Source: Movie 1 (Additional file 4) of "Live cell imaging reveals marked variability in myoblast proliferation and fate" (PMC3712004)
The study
The authors use live cell imaging and lineage tracing to follow individual cells of the C2 muscle precursor (myoblast) line in culture, with or without the growth factor IGF-I.

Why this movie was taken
It shows the manual tracking of labelled cells and their progeny. C2 cells carrying EGFP under the constitutive EF-1α promoter were mixed 1:4 with unlabelled C2 cells, which are not visible here. EGFP (white/grey) marks cells for tracking; it does not report differentiation. Single fluorescence panel with coloured numbers and lines from the tracking; their colour code is not explained, but they are presumably cell identities and paths. Cells near the field border were excluded from analysis. 10× objective, one image every 15 min for 60 h from plating: 24 h in growth medium, then 36 h in low-serum differentiation medium (change expected near frame 96). The caption mentions no IGF-I. No clock or scale bar.

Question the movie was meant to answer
What does each labelled cell, and any progeny, do over time before and after the medium change?

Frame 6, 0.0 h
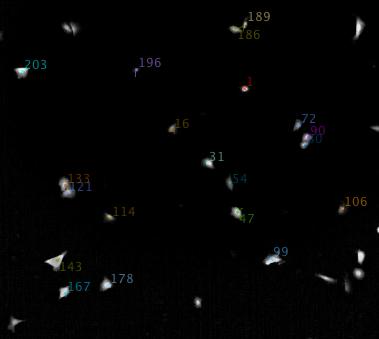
These are C2 myoblasts, mononucleated muscle precursors that crawl and divide while serum mitogens keep them cycling. In other work, lowering serum lets such cells leave the cell cycle, switch on myogenin and muscle genes, align and fuse into multinucleated myotubes, while some die and others stay undifferentiated. A population average blurs these fates together, so the experiment follows individual founders and their progeny through 24 h of growth and then 36 h of low serum, asking which divide, survive or are lost.

At plating the labelled cells are sparse and single or in small clusters, and none has the long form of a myotube. The dark spaces between them are not empty, because roughly four in five cells carry no EGFP. Many labelled cells are still compact, as expected of cells only beginning to attach, whereas founder 143 has already spread into a triangle with pointed corners, probably adhering protrusions. Founders 133 and 121 touch, as do 90 and its numbered neighbour; they could be recent sisters or cells that settled together, and one frame cannot tell. EGFP brightness varies between cells, probably through differences in expression and cell thickness, and says nothing about differentiation. Most of the unnumbered cells lie near the border, consistent with their exclusion.

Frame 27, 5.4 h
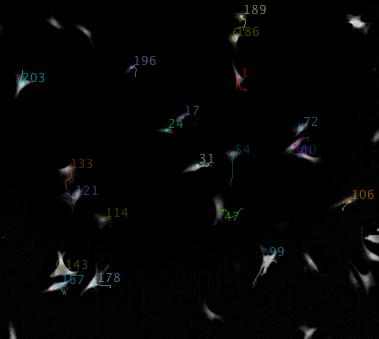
The myoblasts have finished settling and are now crawling on the substrate, and one founder has divided. Cells that were compact, such as 178, 203 and founder 1, have spread into spindles or pointed, branched shapes over several hours, probably as integrin adhesions form and actin-driven protrusions extend. Cell 114 and the 133–121 pair look dimmer as they flatten, more likely because the cells are thinner than because they lost EGFP.

Motility differs between cells: 54 elongates and then travels along a nearly straight path, 47 turns as it goes, and 143 stays almost in place while reshaping its corners. Cells 133 and 121 pull apart, so their contact was not lasting adhesion, though they could still be sisters.

Founder 16, still a single cell at 3.6 h, is replaced by two small cells, 17 and 24, by 4.4 h, and these then separate. This fits mitosis in serum, probably by a cell already in S or G2 at plating.

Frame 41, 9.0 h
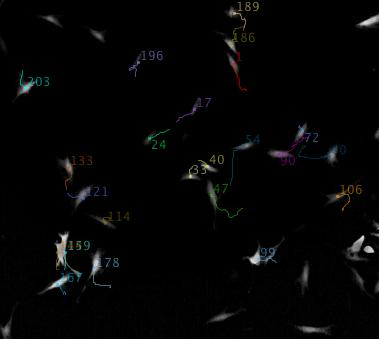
Two more founders divide in serum, and their shape changes now show mitosis directly. Founder 143, still a spread triangle at 5.4 h, is a bright sphere by 5.9 h, and two cells, 159 and its sister, have respread in its place by 6.7 h. Founder 31 is spread at 6.7 h, is two touching bright spheres at 7.2 h, and has become the flattening daughters 33 and 40 by 7.7 h. Such rounding normally comes from weakened adhesions and cortical actomyosin tension. The brief brightness reflects thicker cells, not more EGFP.

Sisters behave differently afterwards: 17 and 24 keep crawling apart, 33 and 40 stay close, and 159 and its sister elongate side by side, still overlapping. Cells 90 and 80 also separate, so their early contact was transient too. The other numbered founders remain single, so divisions are staggered, as expected if the cells were plated at different cell-cycle stages. A rounded, unnumbered cell near the border at 9.0 h may be entering mitosis or dying.

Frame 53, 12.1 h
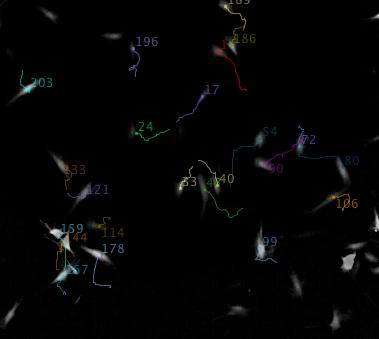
The myoblasts spend this interval mainly migrating: no numbered cell rounds or divides, so the tracked divisions remain staggered. Cell 1 crawls steadily up to 186, 90 continues away from 72, and 24 turns partway along its path, whereas 203 and 121 barely move. Such differences under the same medium probably reflect how stably each cell keeps its front–rear polarity and adhesions.

Cell 99 gradually withdraws a long, thin process between 9.5 and 12.1 h while its body stays put, as when an adhesion at the tip releases and actomyosin pulls the process in. Cell 80 lengthens and its tip reaches 106 by about 11.5 h; this is contact, with no evidence of fusion.

Sister pairs are loosening. Cell 159 and its sister, 144, pull apart into separate branched bodies, trailing a long process that grows very thin beside 167. Cells 33 and 40 now lie on either side of 47.

The rounded border cell becomes two touching spheres at 9.2 h and these respread within about an hour, so it was in mitosis, not dying.

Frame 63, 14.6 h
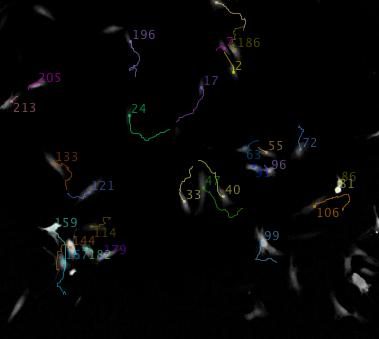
Six numbered founders divide within about 2.5 h, so the cells are more synchronous than my "staggered" description suggested. Founder 54 has become 63 and 55 by 12.6 h, and 178 gives 179 and 182 by 12.8 h. Founder 1 rounds at 12.8 h and yields 2 and 7 by 13.3 h; 203 rounds at 13.3 h and yields 205 and 213 by 13.8 h. Founder 90 gives 91 and 96 by 13.8 h, and 80 gives 81 and 86, still bright and compact, at 14.6 h. Plating may have partly aligned their cycles, with serum then carrying many from G1 to mitosis together, though 133, 121, 47 and 106, among others, remain undivided.

Cell 80 contracts from a spindle before dividing beside 106, so their contact led neither to fusion nor to cycle exit. Most new daughters flatten within an hour.

The small, bright body that appears beside 167 is not a rounded cell. The long trailing process of the 144–159 pair, probably 144's, thins, snaps off by about 12.6 h and shortens into it. Its rear adhesion probably held while the cell body crawled on, leaving behind a piece of cytoplasm that stays compact to 14.6 h.

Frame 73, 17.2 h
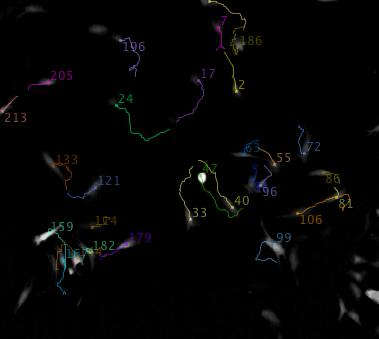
Founder 47 enters mitosis, while the daughters of the earlier burst of divisions return to interphase and disperse. Cell 47 is still broad and spread at 16.7 h but a bright sphere at 17.2 h, and no daughters are visible yet. Its delay relative to the other founders probably reflects a longer G1 or an earlier cycle stage at plating. Its neighbours 33 and 40, born about 9.5 h ago, remain spread and undivided.

Sisters 81 and 86 flatten and separate by about 16 h, as mitotic rounding gives way to renewed adhesion. Cells 2 and 7 crawl in opposite directions, and 179 leaves 182, whereas 91 and 96 stay close, so separation after division varies. Cell 99 shifts its body while leaving a thin process behind, probably a slowly releasing rear adhesion.

An unnumbered border cell becomes two bright spheres at 16.4 h, then respreads, consistent with division. The detached fragment beside 167 keeps its EGFP and stays compact, so its membrane is still intact, and 144 is crawling back toward it.

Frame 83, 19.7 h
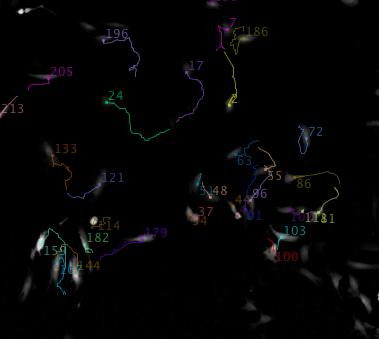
A second wave of mitosis passes through the myoblasts, and one family reaches its second division. Cell 47 completes division into 51 and 48 by 17.7 h. Cell 99 rounds at 17.7 h but keeps a thin process, and by 17.9 h its daughters 100 and 103 lie along that process's axis. In other cells, retraction fibres help orient the spindle, so adhesion geometry may have guided this division. Founder 106 rounds at 18.5 h and yields 107 and 111 by 19.0 h.

Sisters 33 and 40, born at about 7.7 h, divide only about half an hour apart: 33 gives 34 and 37 by 19.2 h, and two small bodies replace 40 by 19.7 h. Their roughly 12 h cycles probably match through inherited cell-cycle regulators. Sisters 17 and 24, born earlier, remain undivided, so cycle length varies between families. Cell 114 is bright and round, probably entering mitosis.

Cell 144 crawls onto the detached fragment by about 17.7 h. The fragment flattens along the cell's flank and is still there at 19.7 h; whether it only adheres or rejoins the cytoplasm cannot be seen.

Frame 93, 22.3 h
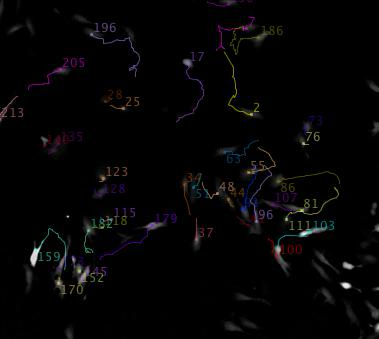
The second wave of mitosis now reaches most of the late founders, still in serum. Cell 114 has become 115 and 118 by 20.3 h, and 72 gives 73 and 76 by 21.0 h. Cell 121 rounds at 20.5 h and yields 123 and 128 by 21.0 h; 133 follows about half an hour later with 135 and 140. That timing fits my suggestion that 121 and 133 are sisters but does not prove it, because 167, among others, also divides in this window.

The division of 133 is unusual. One half is twice as long as the other at 21.3 h, and after two flat daughters spread, a small, bright, compact third body is left beside them, untracked. It could be a pinched-off piece of cytoplasm or the product of an abnormal mitosis.

Two families reach their second division: 24 gives 25 and 28 by 20.5 h, about 16 h after birth, and 144 gives 145 and 152 by 21.5 h, about 15 h after birth. Their sisters have not divided: 17 is only brighter and more compact, perhaps approaching mitosis, and 159 remains elongated. The close match of 33 and 40 is therefore not universal.

Many of these newborn cells will probably still be in G1 at the medium change, when, in other work, myoblasts are most sensitive to mitogen withdrawal.

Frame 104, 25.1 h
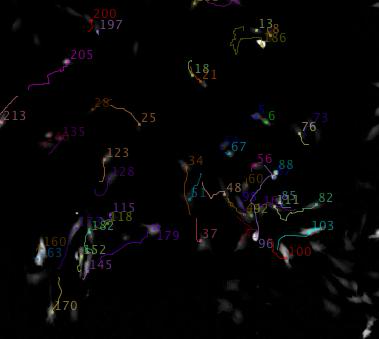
Mitosis continues across the nominal medium change at 24 h, as cells born in the first burst reach their second division. Cell 7 rounds at 23.8 h and gives 8 and 13 by 24.1 h, and its sister 2 divides by 24.6 h. Sisters 55 and 63 divide by 23.8 and 24.1 h; 81 gives 82 and 85 by 24.1 h, and 86 follows by 25.1 h. Cell 91 divides by 24.1 h, and its sister 96 is now round. These cycles last roughly 10–12 h, and sisters stay within about an hour, supporting inherited timing.

Cell 17 yields 18 and 21, and 159 yields 160 and 163, by 22.8 h, so I made too much of their lag behind sisters 24 and 144. Founder 196 also divides, and 186 rounds.

Divisions after 24 h are expected even without mitogens: these cells had probably passed the G1 restriction point in serum. No alignment or fusion is evident yet.

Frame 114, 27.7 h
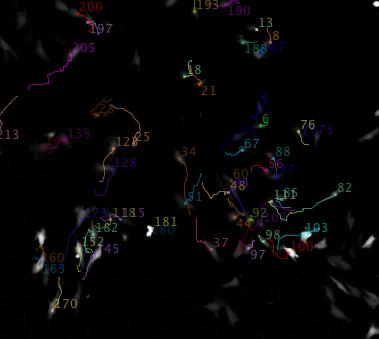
The myoblasts are finishing the divisions they began in serum, and the wave of mitosis thins to three numbered cells. Cells 96 and 186, both round at 25.1 h, have become 97 and 98, and 187 and 188, by 25.6 h. Cell 179 is still spread at 26.9 h, a sphere at 27.2 h and the compact pair 180 and 181 by 27.7 h. It divides over 3 h after the nominal medium change, but S, G2 and M together usually take longer than that, so it had probably entered S phase in serum.

Its sister 182 remains spread and undivided, so the close sister timing I stressed does not hold in every family.

Recent daughters 87 and 88 flatten and separate within about an hour, and 82 keeps crawling, so adhesion and motility persist in low serum. Cells 100 and 103 are brighter and more compact, perhaps nearing mitosis.

Fewer divisions may simply mean that most cells are newly born; cell-cycle exit cannot be judged yet, and no tracked cell is visibly lost or fused.

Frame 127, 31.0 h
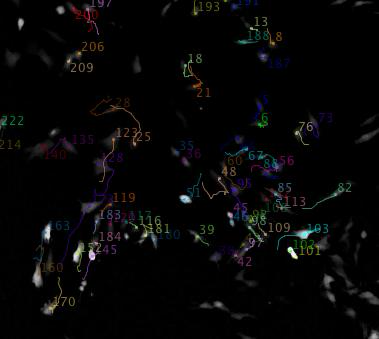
Another wave of mitosis runs through the myoblasts 4–7 h after the nominal medium change, so the earlier thinning was a lull between waves rather than cell-cycle exit. Founder 31's family reaches its third division: 37 divides by 29.5 h, 34 and 41 by 30.0 h, and 44 by 31.0 h. Cells 107 and 111 also divide by 28.7 h, as do 118 and 115 by 29.5 and 30.0 h. All were born at about 19–20 h, so their cycles remain roughly 10–11 h and low serum has not visibly delayed them. They had probably committed to S phase before or near 24 h.

Cell 182 divides by 28.2 h, only about half an hour after 179, so I was wrong to call that family an exception to close sister timing. Cell 100 rounds and yields 101 and 102 by 31.0 h, while its sister 103 stays elongated. Cell 145 is rounding.

Cells 123, 128, 135 and 140, born only slightly later, remain undivided; whether they are slow or leaving the cycle is unclear. No fusion is evident.

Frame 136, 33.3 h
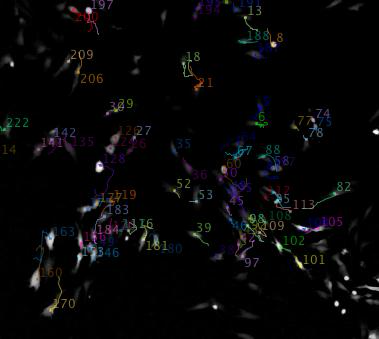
The myoblasts keep dividing 7–9 h after the nominal medium change, and the cells I wondered about were slow, not arrested: 140 gives 141 and 142 by 32.6 h, 123 has divided by 33.1 h, and 128 is a sphere at 33.3 h. Only 135 of those four is still spread. Sisters remain loosely matched: 51 and 48 divide by 31.5 and 31.8 h, 145 and 152 by 31.5 and 32.1 h, 25 and 28 by 32.1 and 33.1 h, and 76 and 73 by 31.8 and 33.3 h. Cell 103 divides about 1.5 h after sister 100.

Cell 56 is more telling. Born around 24 h, it yields 57 and 58 by 33.1 h, while 8, of similar age, rounds. Much of their cycle ran in low serum, so they probably inherited commitment from mothers exposed to serum, through persistent cyclin–CDK activity, or residual mitogens sufficed.

Death probably begins too. Near the border, some round cells split and respread, but at least two bodies stay compact from about 31.8 to 33.3 h, longer than most mitotic rounding here. Cell 113, about 5 h old, shrinks from a spindle at 32.8 h to a small, lumpy body at 33.3 h, unlike the smooth spheres of mitosis. No myotubes are evident.

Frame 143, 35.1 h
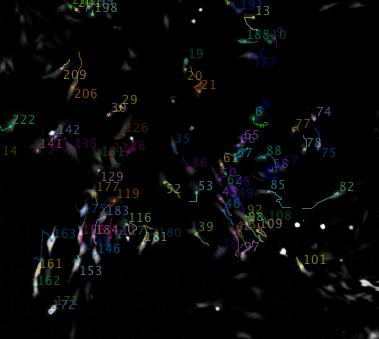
Death is now clear among the tracked myoblasts, 10–11 h after the nominal medium change, while others still divide. Cell 112 collapses by 33.6 h, within about half an hour of likely sister 113, and both leave small, lumpy remnants. Sisters 104 and 105, spread at 34.1 h, collapse into bright compact bodies at about 34.6 h and lose their numbers; 102 follows by 35.1 h. They are only about 2–4 h old, too young for mitosis, and do not respread, so apoptotic rounding fits best. Cell 27 is lost by 34.9 h, with a bright remnant nearby. Lost serum survival signalling, such as PI3K–Akt, probably contributes.

Two pairs collapse almost together, suggesting inherited susceptibility, but 102's sister 101 stays spread.

Meanwhile 128 and 60 divide by 33.6 h, 8 by 33.8 h, 160 by 34.1 h, 170 by 34.6 h and 18 by 34.9 h. The bright body overlying 142 is not 142 itself, which is spread beneath it. It is the compact body left beside 140 since 133 divided, and at 34.9 h it shrinks to a brighter sphere, so it may be dying. No fusion is evident.

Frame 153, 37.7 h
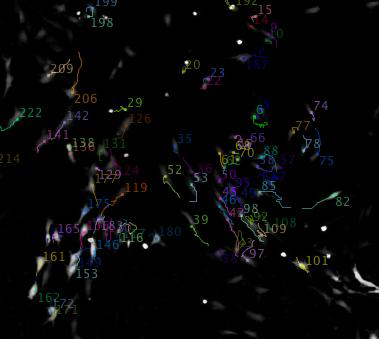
Death and division now run side by side among the myoblasts, 11–14 h into nominal low serum. Cells 181 and 188, spread at 36.4 h, become bright, compact bodies and lose their numbers by 36.9 h; 181 is lumpy as it collapses. Neither respreads by 37.7 h, favouring apoptotic rounding over mitosis. Cells 30, 19 and 184 also lose their numbers, with bright bodies nearby, so they probably die too. Their likely sisters (180, 187, 29, 20 and 183) remain tracked, which weakens my suggestion of inherited susceptibility. Small differences in survival signalling or pro-apoptotic protein levels could separate such sisters.

Cell 163 divides by 35.6 h, 13 and 21 by 36.4 h, and 67 by 37.2 h. Cell 135 is a sphere at 36.9 h and yields 136 and 138 by 37.7 h, about 16–17 h after birth: slow, not arrested.

The bright body on 142 becomes lobed at 35.6 h and is gone by 35.9 h, probably detached or engulfed after death, while 142 itself lengthens into a spindle. Several neighbouring cells around 153 and 161 lie roughly parallel, but crowding could explain this, and no tracked fusion is evident.

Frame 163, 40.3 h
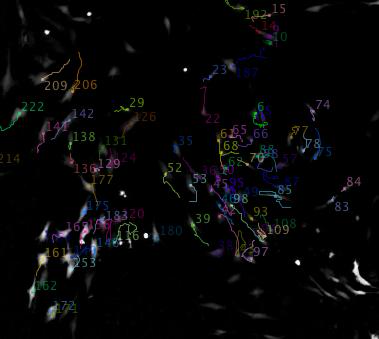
Death now claims more labelled cells than division adds. Cell 101 is still spread at 38.5 h, but is a bright sphere by 39.0 h and has not respread by 40.3 h; it is about 8 h old, so apoptosis fits better than mitosis. With 102, 104 and 105 already gone, founder 99's whole family appears lost. I discounted inherited susceptibility too quickly, although a shared local environment could also explain this. Cells 20, 198, 199 and 119 also lose their numbers, with bright bodies nearby; 20 follows its likely sister 19.

Bright bodies near 101 dim sharply between 38.2 and 38.5 h while staying compact. They have probably lost membrane integrity and leaked EGFP, which strengthens the case for death.

Meanwhile 82 gives 83 and 84 by 38.2 h, and 92 divides by 38.5 h. Both were born around the nominal medium change, so nearly their whole 14 h cycle ran in low serum, slower than the earlier 10–12 h. Likely sisters 85 and 95 remain undivided. No tracked fusion is evident.

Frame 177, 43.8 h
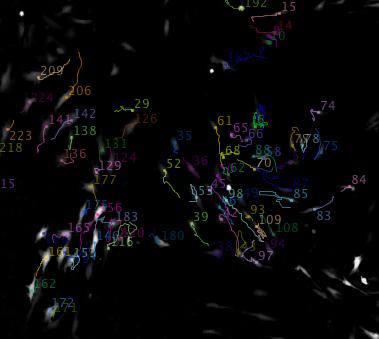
Most surviving myoblasts now neither divide nor die, roughly 16–20 h into nominal low serum, so many have probably left the cell cycle, although EGFP cannot confirm this. Only two numbered divisions are clear, both near the border: 222 gives 223 and 224 by 40.8 h, and 214 gives 215 and 218 by 41.5 h.

Death continues. Likely sisters 22 and 23 lose their numbers by 40.8 and 42.1 h, and 95 by 43.3 h, with compact bright bodies nearby. Founder 16's family has now lost most tracked members, while 29 survives, so death again clusters by family without being uniform. An older pair of bright remnants between 177 and 180 fades by 42.1 h and vanishes by 42.6 h, consistent with late membrane rupture and EGFP leakage.

Survivors remain motile: 156 crawls toward 175, and 83 lengthens into a spindle. Near 156, cells 175 and 146 lie roughly parallel, possibly early alignment, but their bodies remain distinct and no fusion is evident.

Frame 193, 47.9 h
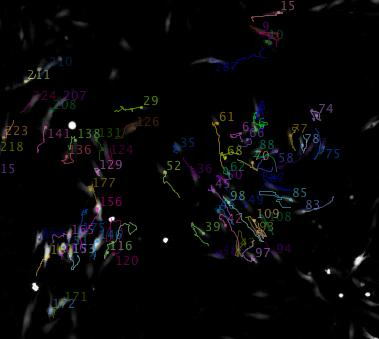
Death picks up again among the myoblasts, 20–24 h into nominal low serum, so I was premature in describing most survivors as neither dividing nor dying. Cell 53 is a bright compact body by 44.6 h, then 84 and 183 by 45.9 h, 180 by 46.7 h, and 162 by 47.9 h. All shrink into small bodies, several of them lumpy at first, and lose their numbers without daughters appearing. The body beside 53's last position fades by 47.2 h, consistent with membrane rupture and EGFP leakage.

With 180 and 183 gone after 181 and 184, founder 178's whole family appears lost, although these deaths spread over about 10 h. Shared susceptibility may therefore set risk more than timing. Sisters 83 and 161 outlive 84 and 162.

Division persists. Cell 209 rounds at 44.6 h and gives 210 and 211 by 45.1 h, and 206 yields 207 and 208 by 46.7 h. They are likely sisters descended from 203, so residual proliferation may also run in families. Cell 142 also loses its number, but from 47.4 to 47.9 h it is a smooth sphere, clearly larger than the dying bodies, so it is probably in mitosis. Cell 156 contacts 177, but no fusion is evident.

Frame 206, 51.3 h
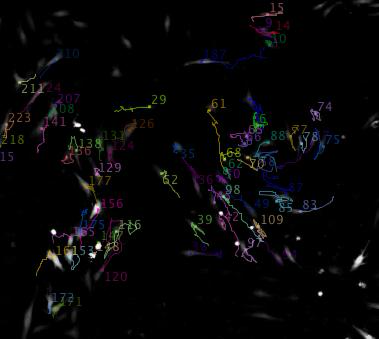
Death remains the main change 24–27 h into nominal low serum, yet some myoblasts still complete a cell cycle, and their daughters fare badly. Cell 142 splits by 48.7 h, about 16 h after its own birth, and both daughters flatten. At 50.5 h they collapse together into lumpy fragments, only about 2 h old. Cell 146 is a bright sphere at 48.5 h and gives 147 and 148 by 49.0 h, about 17 h after birth. This pair also respreads, but two bright bodies lie there at 51.3 h; these daughters may be dying too. A dimmer unnumbered neighbour divides at 49.2 h.

Residual division is thus not confined to 203's family, these cycles ran wholly in low serum, and my possible "early alignment" of 146 with 175 did not mark cycle exit.

Cell 108 loses its number by 49.5 h, 164 by 50.0 h, and 43 and 93 by 50.3 h, with compact bodies nearby. Likely sisters 109, 165, 42 and 94 survive, so family risk does not dictate individual fate. A cell beside 161 becomes a lumpy cluster, probably apoptotic blebbing, and is gone by 49.5 h.

Cells 177 and 156 stay in end-to-end contact but distinct; no fusion is evident.

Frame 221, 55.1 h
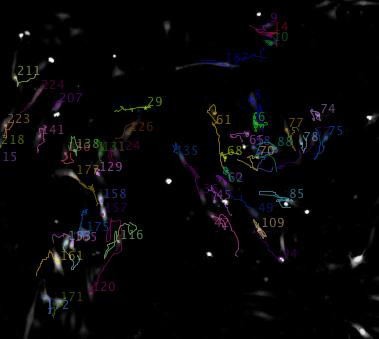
Death continues to thin the myoblasts 27–31 h into nominal low serum, while cell 156 divides again. It becomes a sphere at 52.6 h, about 20 h after its own birth, yields 157 and 158 by 53.1 h, and both spread into spindles. Its end-to-end contact with 177 therefore led to neither fusion nor cycle exit. By its number, 156 is probably a cousin of 146, so slow residual division may be partly lineage-linked, although 142 and 203's descendants show it in other families.

146's daughters fare differently: 147 and 148 lose their numbers by 52.1 h and leave compact bodies, so they probably died within about 3 h of birth, as 142's daughters did. Completing a cycle does not guarantee survival. Cell 52 rounds by 52.1 h and never respreads, following likely sister 53; likely sisters 39 and 38 collapse by 52.6 and 53.1 h, and 39's remnant fades by 54.6 h, suggesting EGFP leakage. Cells 15, 208, 210, 98 and 83 also disappear from tracking, with bright bodies near most of them. Founder 90's last tracked descendant, 94, now ends at a bright body.

Survivors 177 and 187 lengthen, possibly early differentiation, but no fusion is evident.

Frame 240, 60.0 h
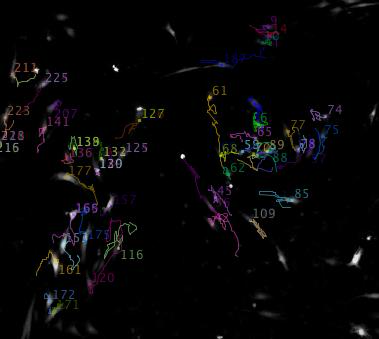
Death is the only clear fate change as the myoblasts reach about 36 h in nominal low serum; no tracked cell visibly divides. Cell 158 rounds beside 157 by 55.9 h, only about 3 h after birth, and its compact body is gone by 59.2 h, whereas sister 157 stays spread. Likely sisters 49 and 50 lose their numbers by 56.7 h, leaving compact bodies, so 47's tracked family appears lost. Cell 29 rounds by 57.7 h and breaks into lobes, ending 16's visible tracked lineage, and spindle 35 collapses by 59.2 h. Family background thus seems to shift risk, probably through inherited survival signalling, while chance still separates sisters.

Many new numbers (127, 130, 132, 139, 225) appear together at 60.0 h without any cell rounding or splitting, so they probably reflect track bookkeeping, not mitosis; the bright body beside 127 is 29's remnant.

Survivor 177 stays elongated. Cell 187 is now a long, thin process-bearing spindle, nearly twice its length at 48 h, with a second swelling toward one end. That shape fits early muscle differentiation, but EGFP reports neither differentiation nor nuclei, so a second nucleus from an unlabelled partner can be neither shown nor excluded.

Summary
These C2 myoblasts respond to serum, which drives their cell cycle and supports survival. About 20 numbered founders attached, spread and crawled over the first 5 h. They divided by rounding, splitting and respreading, first at 4–8 h, then in waves near 12–15, 17–22 and 23–25 h. Sisters often divided close together, and most cycles lasted 10–16 h.

Lowering serum at a nominal 24 h did not stop division at once. Another wave ran from about 28 to 34 h, probably because many cells had already committed to S phase. Apparent deaths began at about 32–33 h: cells collapsed into small, often lumpy bodies, failed to respread and lost their numbers, and some remnants later dimmed, probably leaking EGFP. Deaths continued to 60 h, while divisions became rare; the last tracked one yielded 157 and 158 by 53.1 h. Some survivors, including 177 and 187, elongated. Some have probably left the cycle, but neither differentiation nor fusion is shown.

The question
The movie answers the question partly. Division is clear for many families: 47 rounds at 17.2 h, and 100 has become 101 and 102 by 31.0 h. The comparison of 31.0, 40.3 and 60.0 h shows growth of the tracked families, then loss of many members beside persistent survivors such as 177, 161 and 85. Before the medium change, division and migration dominate; afterwards, cells divide, apparently die or persist undivided.

Death is inferred from shape and lost numbers, without a death marker. A lost number alone is not enough: 142 lost its number while rounding but then divided. Differentiation cannot be judged from EGFP, and fusion with unlabelled cells could be missed. Crowded labels obscure some ancestry, and one field without a constant-serum control cannot prove that low serum caused the deaths.

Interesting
1. Death clusters by family. The tracked descendants of 99, 178 and 47 appear lost, whereas 72's four (74, 75, 77, 78) remain at 60.0 h. Inherited survival signalling or shared surroundings could explain this; in cisplatin-treated colon cancer cells, sisters shared fates more than unrelated neighbours at similar distances did [PMC6299096]. Confidence is moderate. Barcoding, separating sisters, and a caspase reporter could test it, with spatial neighbours as controls.

2. Late division often precedes loss. After 44 h, five numbered mothers (209, 206, 142, 146, 156) produced ten daughters, of which seven were lost; 147, 148, 158 and both untracked daughters of 142 collapsed within about 3 h of birth. Dividing without mitogens may leave newborn cells vulnerable. Confidence is low to moderate, given the numbers. CDK2 and caspase reporters, with brief IGF-I or serum rescue at birth, could test it.

3. Sisters often share division timing: 33 and 40, or 179 and 182, divide about half an hour apart, but 17 and 24 about 2 h. Mothers may pass on cyclin–CDK and p21 levels. Confidence in the pattern is moderate, in the mechanism low. Sister correlations could be compared with age-matched unrelated pairs, using p21 and CDK2 reporters.

